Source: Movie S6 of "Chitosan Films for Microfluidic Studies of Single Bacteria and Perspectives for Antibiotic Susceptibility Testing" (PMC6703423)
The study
The authors coat glass slides with thin films of chemically defined chitosan, mount them in microfluidic channels, and film bacteria on them to test adhesion, growth, cell shape and response to antibiotics.

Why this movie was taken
It is part of the description of how different E. coli strains behave on one selected coating, called C5 (degree of acetylation 52.2%, 156 kDa). The matching figure uses UTI698, a clinical strain from a urinary tract infection; the frames themselves name only E. coli, so the strain is likely but not certain. No antibiotic is mentioned for this movie. Single panel, phase contrast (100x objective), no fluorescent marker: cells appear dark on a grey background. General methods: LB medium, 25°C, medium flow through the channel. The printed label is French for "E. coli on a chitosan surface". The printed clock runs from 0 to 250 min over 51 frames, so about 5 min per frame. Scale bar 2 µm.

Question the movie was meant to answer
How do the cells behave on this surface over time, and how are they arranged in space?

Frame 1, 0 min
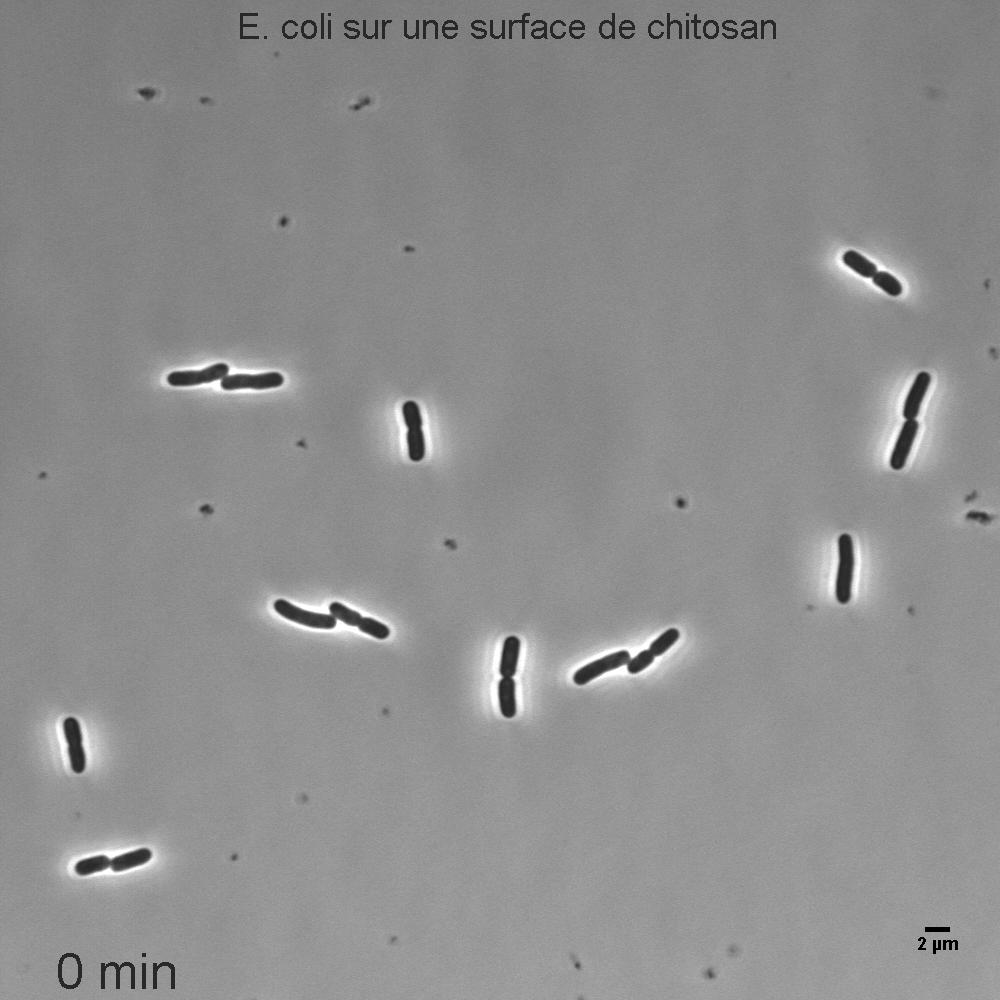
These are E. coli rods, probably the urinary isolate UTI698, held on a thin chitosan film under flowing LB. Chitosan's amines can carry positive charge, while the bacterial envelope is net negative, so electrostatic attraction probably helps hold the cells. In C5 about half of the sugar units are acetylated, which leaves fewer amines to charge; the grip may therefore be firm enough to resist flow yet mild enough to permit growth. In E. coli generally, a rod inserts new peptidoglycan along its side wall, keeps its width nearly constant, then builds a septum at mid-cell under the FtsZ ring. The movie tests whether attached cells keep doing this, and whether daughters stay, spread or wash away.

The cells already look like a population in mid-cycle. Ten well-separated groups lie flat on the film, each a single rod or a short chain. Several rods are pinched at mid-cell, as in septation, and others sit end to end as probable sisters just divided or still separating. In three chains the touching poles have slipped sideways, suggesting that elongating neighbours push against each other while surface adhesion resists their moving straight apart. Cells range from about 2 µm, for apparently newborn daughters, to about 5.5 µm, for pinched rods and one long unpinched rod; there are no filaments or bulging that would signal blocked division or wall damage. One frame cannot show growth rate or how firmly they adhere.

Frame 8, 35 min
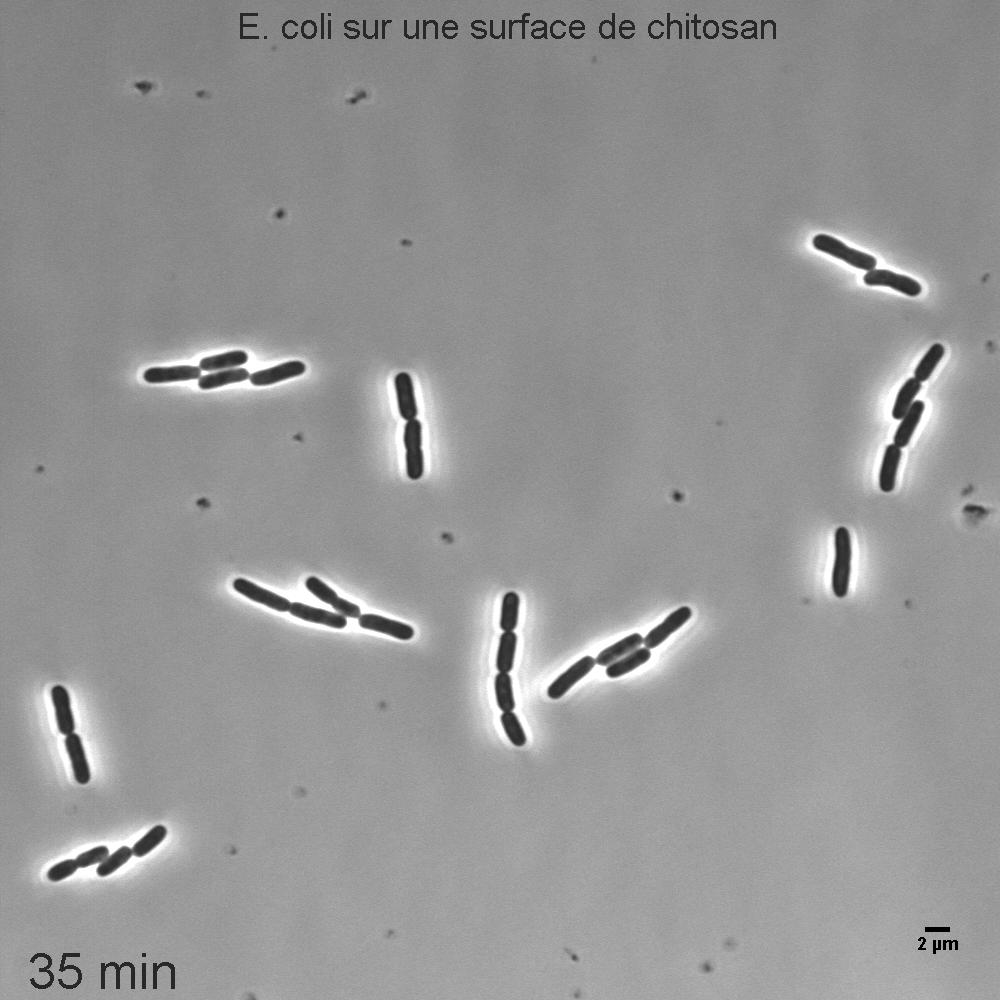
Most of these attached cells are growing and dividing briskly, so C5 holds them without blocking the cell cycle. Simple rods and pairs have stretched about 1.7- to 1.9-fold end to end at roughly constant width, consistent with side-wall peptidoglycan insertion and a doubling time near 40 min. Constrictions have matured into cell boundaries, and several pairs are now four-cell groups. No group has washed away, and the daughters stay beside their sisters.

Arrangement follows from growth under friction. In several groups the two inner cells slip past each other and lie side by side, while the outer cells still point outward. Probably elongation compresses the chain, and surface drag makes sideways sliding easier than pushing both ends apart. One four-cell chain stays single file but bends, perhaps because its poles are still joined.

One cell does not take part: the lone unpinched rod below the right-hand chain is still about 5.4 µm long, with no measurable lengthening since the start. It may be dormant, in lag or damaged; adhesion alone is an unlikely cause, as its neighbours grow.

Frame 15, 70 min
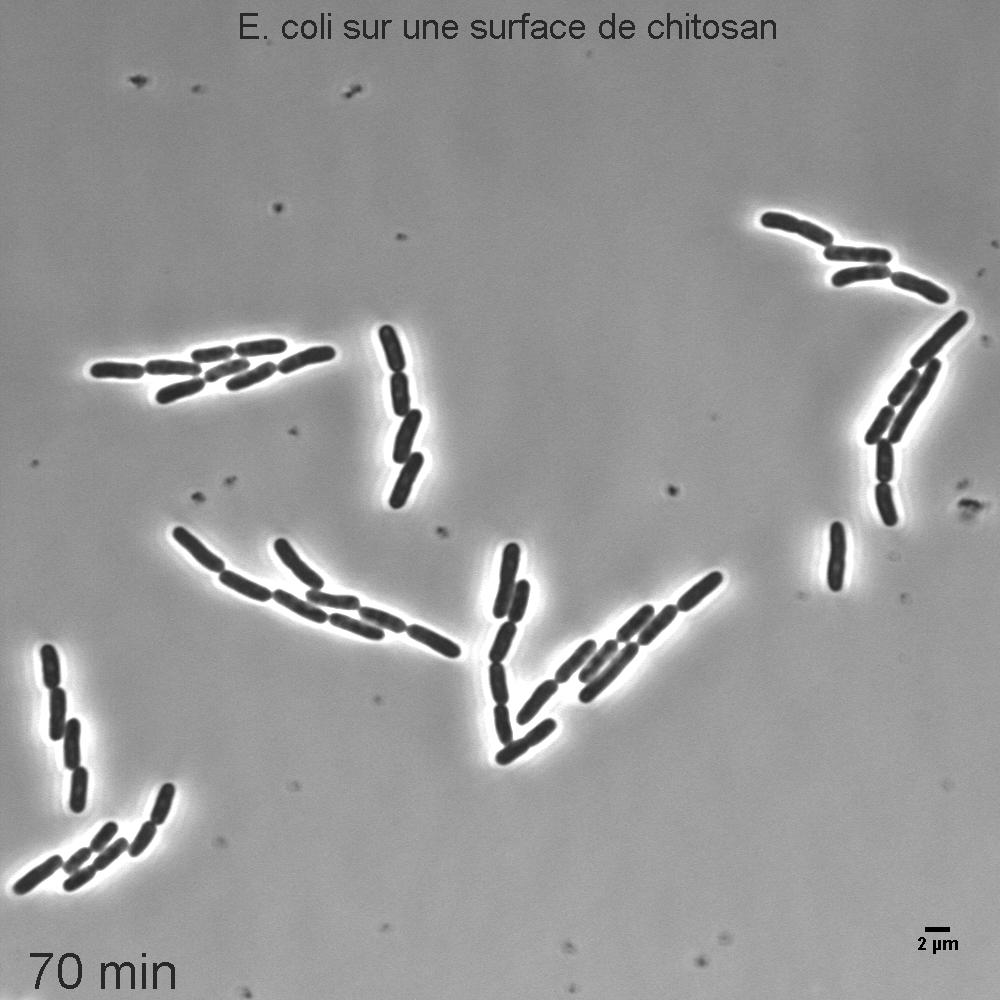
Attached cells are completing about one more growth and division cycle, with no sign of slowing. Pairs have become four-cell groups, and most four-cell groups now hold six to eight rods. Summed rod length in the simplest pair rose about 1.8-fold in 35 minutes, again fitting a doubling time near 40 minutes. Daughters remain attached in a single layer; the paler inner rods probably reflect overlapping phase halos, not lysis.

The bent single-file chain has now broken line. Its end cell swung gradually through about a right angle, while near the opposite end a daughter slid alongside its neighbour. This suggests that bending was early buckling under growth pressure. Adhesion resists detachment yet lets cells pivot and slide, perhaps through many weak contacts that break and re-form. Groups remain elongated, and some are nearly touching.

The lone rod still has not lengthened or pinched, making dormancy or damage likelier than a brief lag.

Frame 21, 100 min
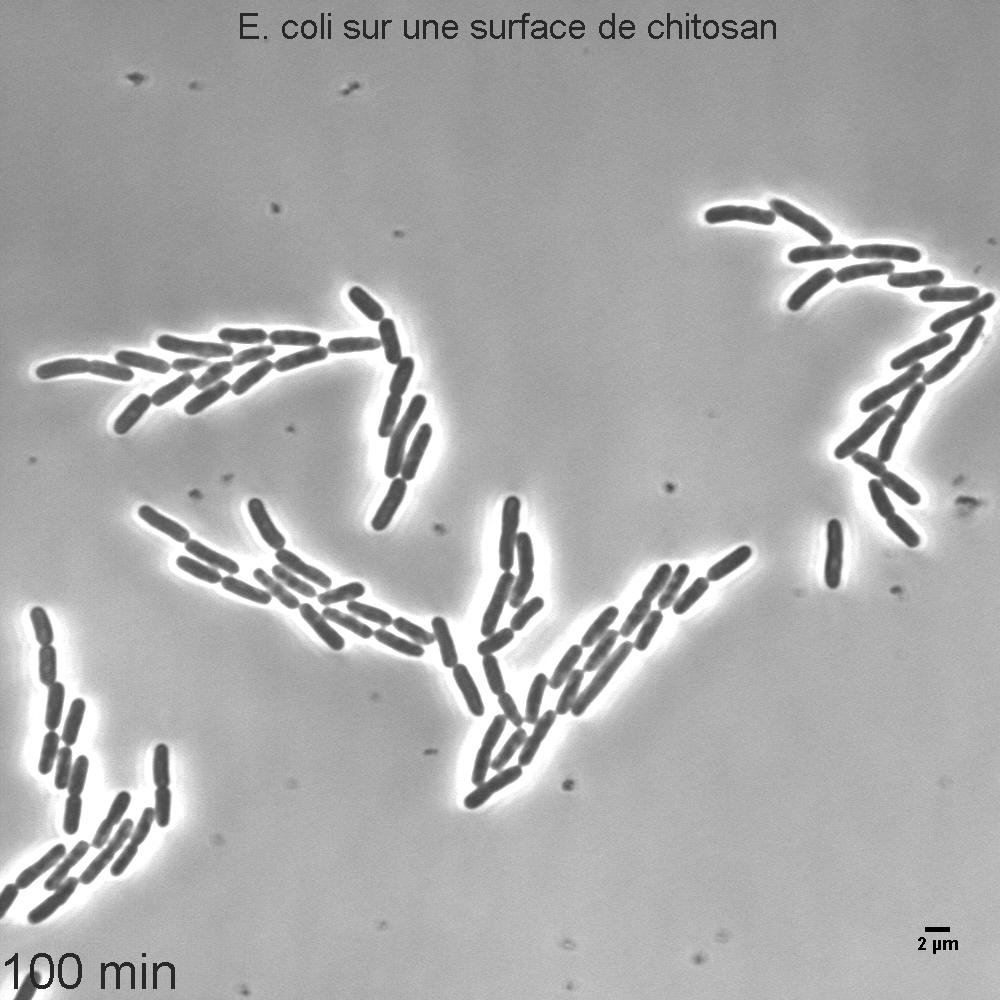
Neighbouring lineages have now grown into each other, so cell arrangement depends on contact between groups as well as crowding within them. The group left of the central chain has gone from about eight rods to sixteen or seventeen, and two former four-cell chains hold about eight. Growth is therefore still near-exponential, doubling in roughly 30–40 minutes. The overall paling here is probably focus or illumination, not lysis.

The closest meeting is at the foot of the central chain. Its folded end cell divided, and the end of the right-hand neighbour grew into the wedge behind it, touching from about 75 min and interleaving by 90 min. To the left, another group's end rod also turns, from shallow to steep, between 75 and 90 min, and divides as it does so. It swings while a gap of more than a micrometre still separates it from the chain, so a push from the growing rods behind it is likelier than a collision. Farther up, the tip of another group now abuts a chain near a fresh division site, where the outer daughter has hinged aside.

Daughters still stay attached in one layer, filling sideways as inner rods slip past each other into staggered rows. The lone rod remains unchanged.

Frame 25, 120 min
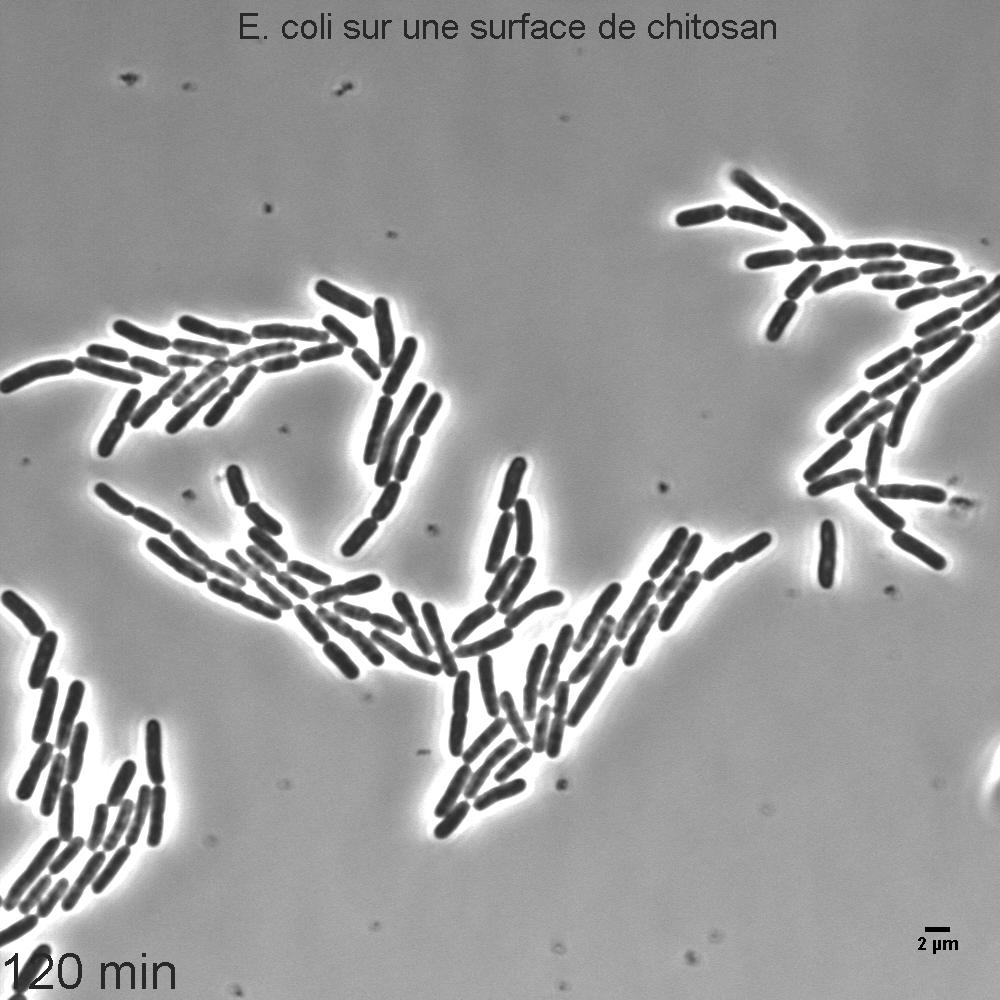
The colonies keep growing at an almost unchanged rate, but where they meet, growth increasingly goes into turning cells. The group left of the central chain has gone from sixteen or seventeen rods to roughly twenty-four, which fits a doubling time near 40 minutes. E. coli K-12 on the same coating, in a companion movie, also doubles its length in slightly over 40 minutes, so the pace is not peculiar to this strain. The rods regained their dark contrast within one frame, which rules out lysis as the cause of the earlier paling.

Not every cell divides. In the chain hanging beside the upper-left group, an inner rod has grown from about 3 µm at 60 min to about 8 µm without pinching, although its neighbours divided. In the chain right of the centre, another has stayed undivided since about 15 min and has nearly stalled at 7 µm.

At the junction, a shallow-lying rod rotated steadily until it lay parallel to the steep rod beside it, while the lower rod of that pair swung upright. Crowding probably aligns rods locally by side-to-side contact. Elsewhere, the rod linking the upper-left group to the hanging chain divided and its daughters tilted, and an outer tip of the right-hand group forked as a new daughter slid past its neighbour. Division thus seems to supply hinges where compressed files buckle.

The lone rod is still unchanged.

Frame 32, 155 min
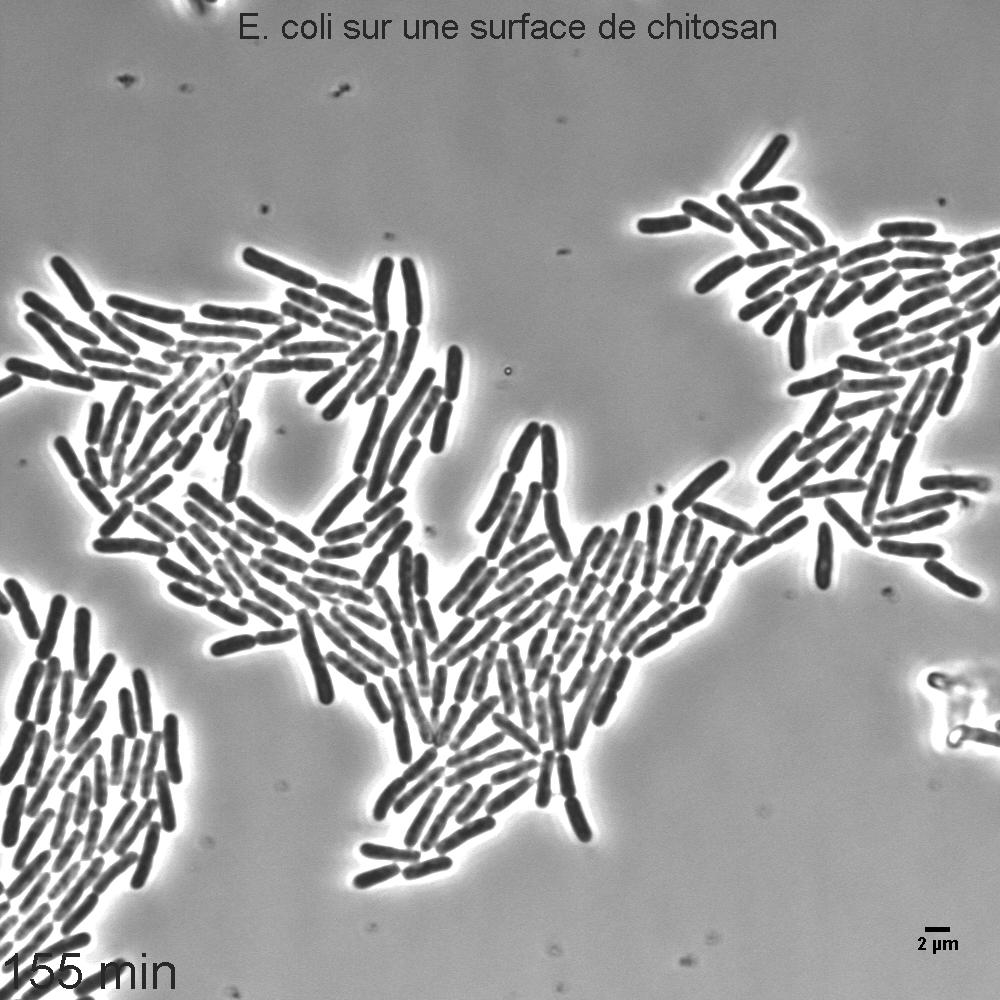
The lineages are fusing into a connected, mostly single-layer sheet, because growth continues in place while adhesion keeps daughters from leaving. Rod numbers have roughly doubled in the central groups, so crowding has not clearly slowed growth. Inner rods pack into locally parallel patches that meet at sharp angles, filling the central notch; growth is known to break flat E. coli colonies into such aligned microdomains (PMC6180060). The upper-left and middle groups meet at both ends from about 130–140 min and now also across the middle, enclosing cell-free pockets.

Blocked tips buckle: the middle group's left end met a hanging rod, folded into a zigzag by 140 min, and was then compressed into the border. At the open lower edge, end rods instead fork outward.

The single layer already has exceptions. In the upper-left group, outlines cross from about 130 min, suggesting that compression has begun to lift or tilt rods over their neighbours. At the tip of the right-hand group, a border rod blurs at its free end, stands off the film around 130–140 min, then lies flat again by 145 min, so adhesion there can be lost and regained.

The undivided rod in the hanging chain has reached about 11 µm, some three times the typical length, still without a constriction. The lone rod has neither grown nor moved appreciably.

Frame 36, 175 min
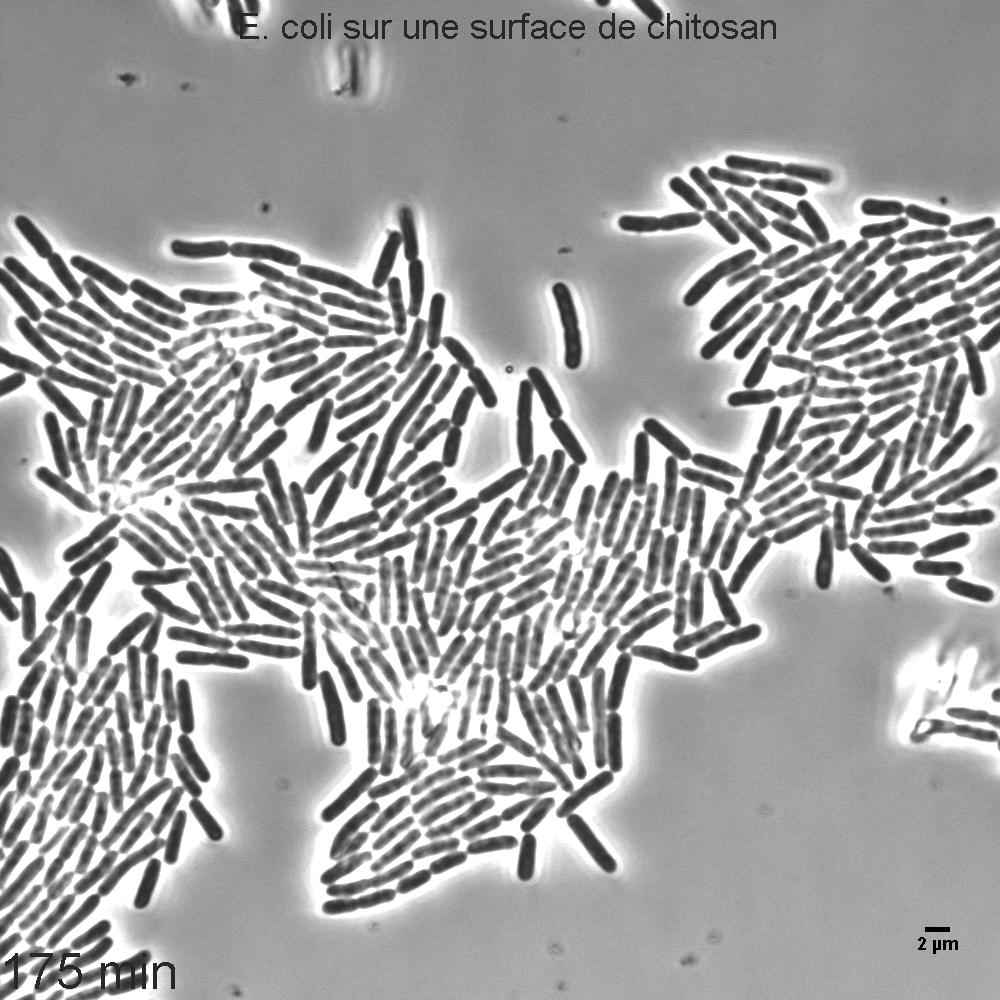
The fusing sheet is beginning to escape into the third dimension. Growth keeps adding rods, but those inside can no longer push the surrounding cells outward fast enough, so some probably tilt or ride up over their neighbours. At the central junction, outlines become irregular at 165 min and turn intensely phase-bright by 170 min; similar spots then appear at the left junction and within the middle group. Several sit where differently aligned patches meet, where packing is poor and compression probably concentrates. Lysis could disturb contrast too, but no gaps open there, so lifting fits better.

Margins still relieve pressure sideways: rods fill most of the enclosed pocket, the middle group closes across the cleft to its left, and the lower-left colony joins the network.

The film also still captures cells. A constricted rod, blurred above the middle group at 170 min, lies flat and sharp nearby by 175 min; it probably arrived in the flow. The lone rod remains unchanged.

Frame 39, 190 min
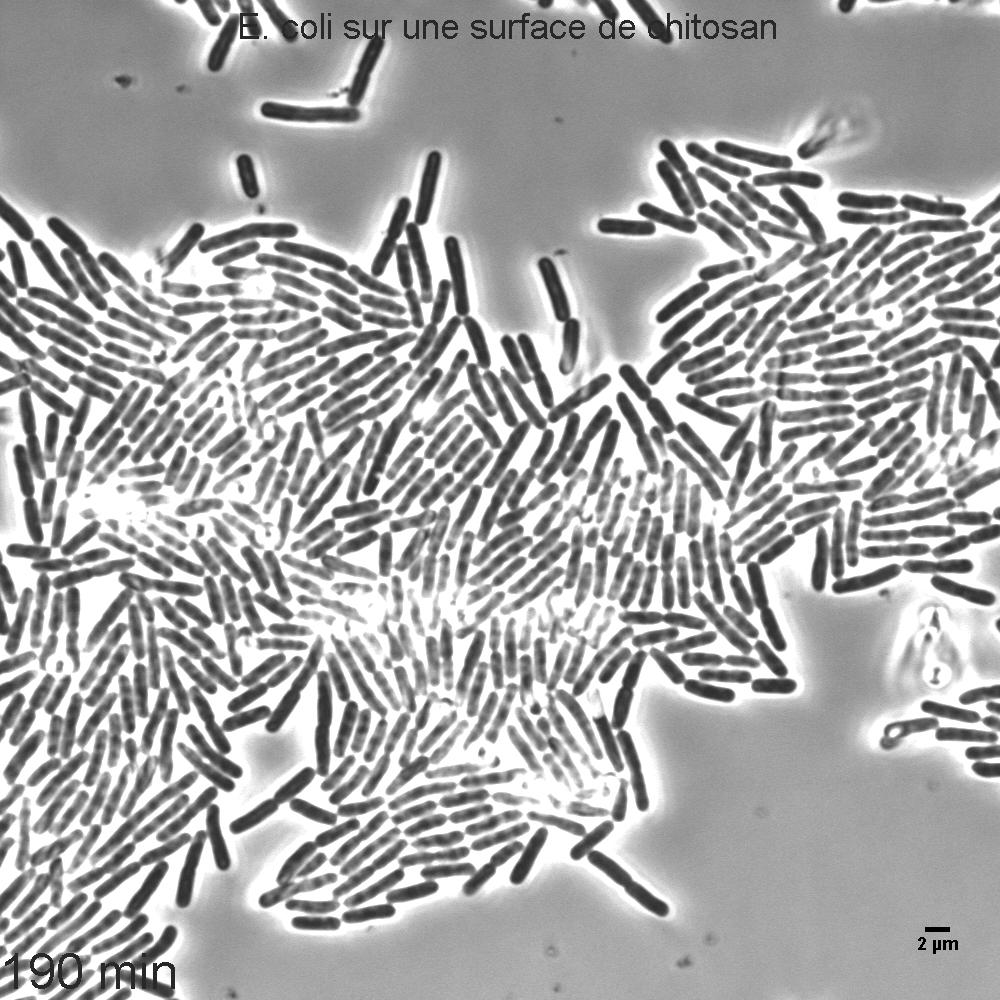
The sheet is still growing, but its crowded interior is now buckling out of plane in many places. Small bright rings with dark centres have multiplied since 180 min, and several are probably rods standing on end, their long axes along the line of sight. In E. coli colonies confined under agarose, mechanical compression likewise drives the first cells out of the layer near the centre (PMC4208374). The bright central junction largely dims by 190 min while new bright patches form nearby without visible gaps, which favours shifting, lifted cells over general lysis.

The two rods that had stopped dividing now look damaged. At the right flank of the middle group, the 8 µm one shows a transparent end at 180 min, and its dark body shortens toward the other pole, leaving what looks like an empty piece of envelope. The 11 µm one develops pale bites in its outline by 185–190 min. Cytoplasm pulling away from the wall in dying cells would explain both, although halos from lifted neighbours could contribute to the second.

Edge rods still lengthen freely: one at the lower margin goes from about 5.8 to 8.1 µm in 15 minutes and pinches. At the left cleft, a border rod elongates, constricts and nearly bridges to the lower-left colony.

The captured rod has divided, so C5 supports newcomers too. A tilted cell above the sheet has settled by 190 min as a flat, constricted rod, and two more rods first lie on bare film nearby.

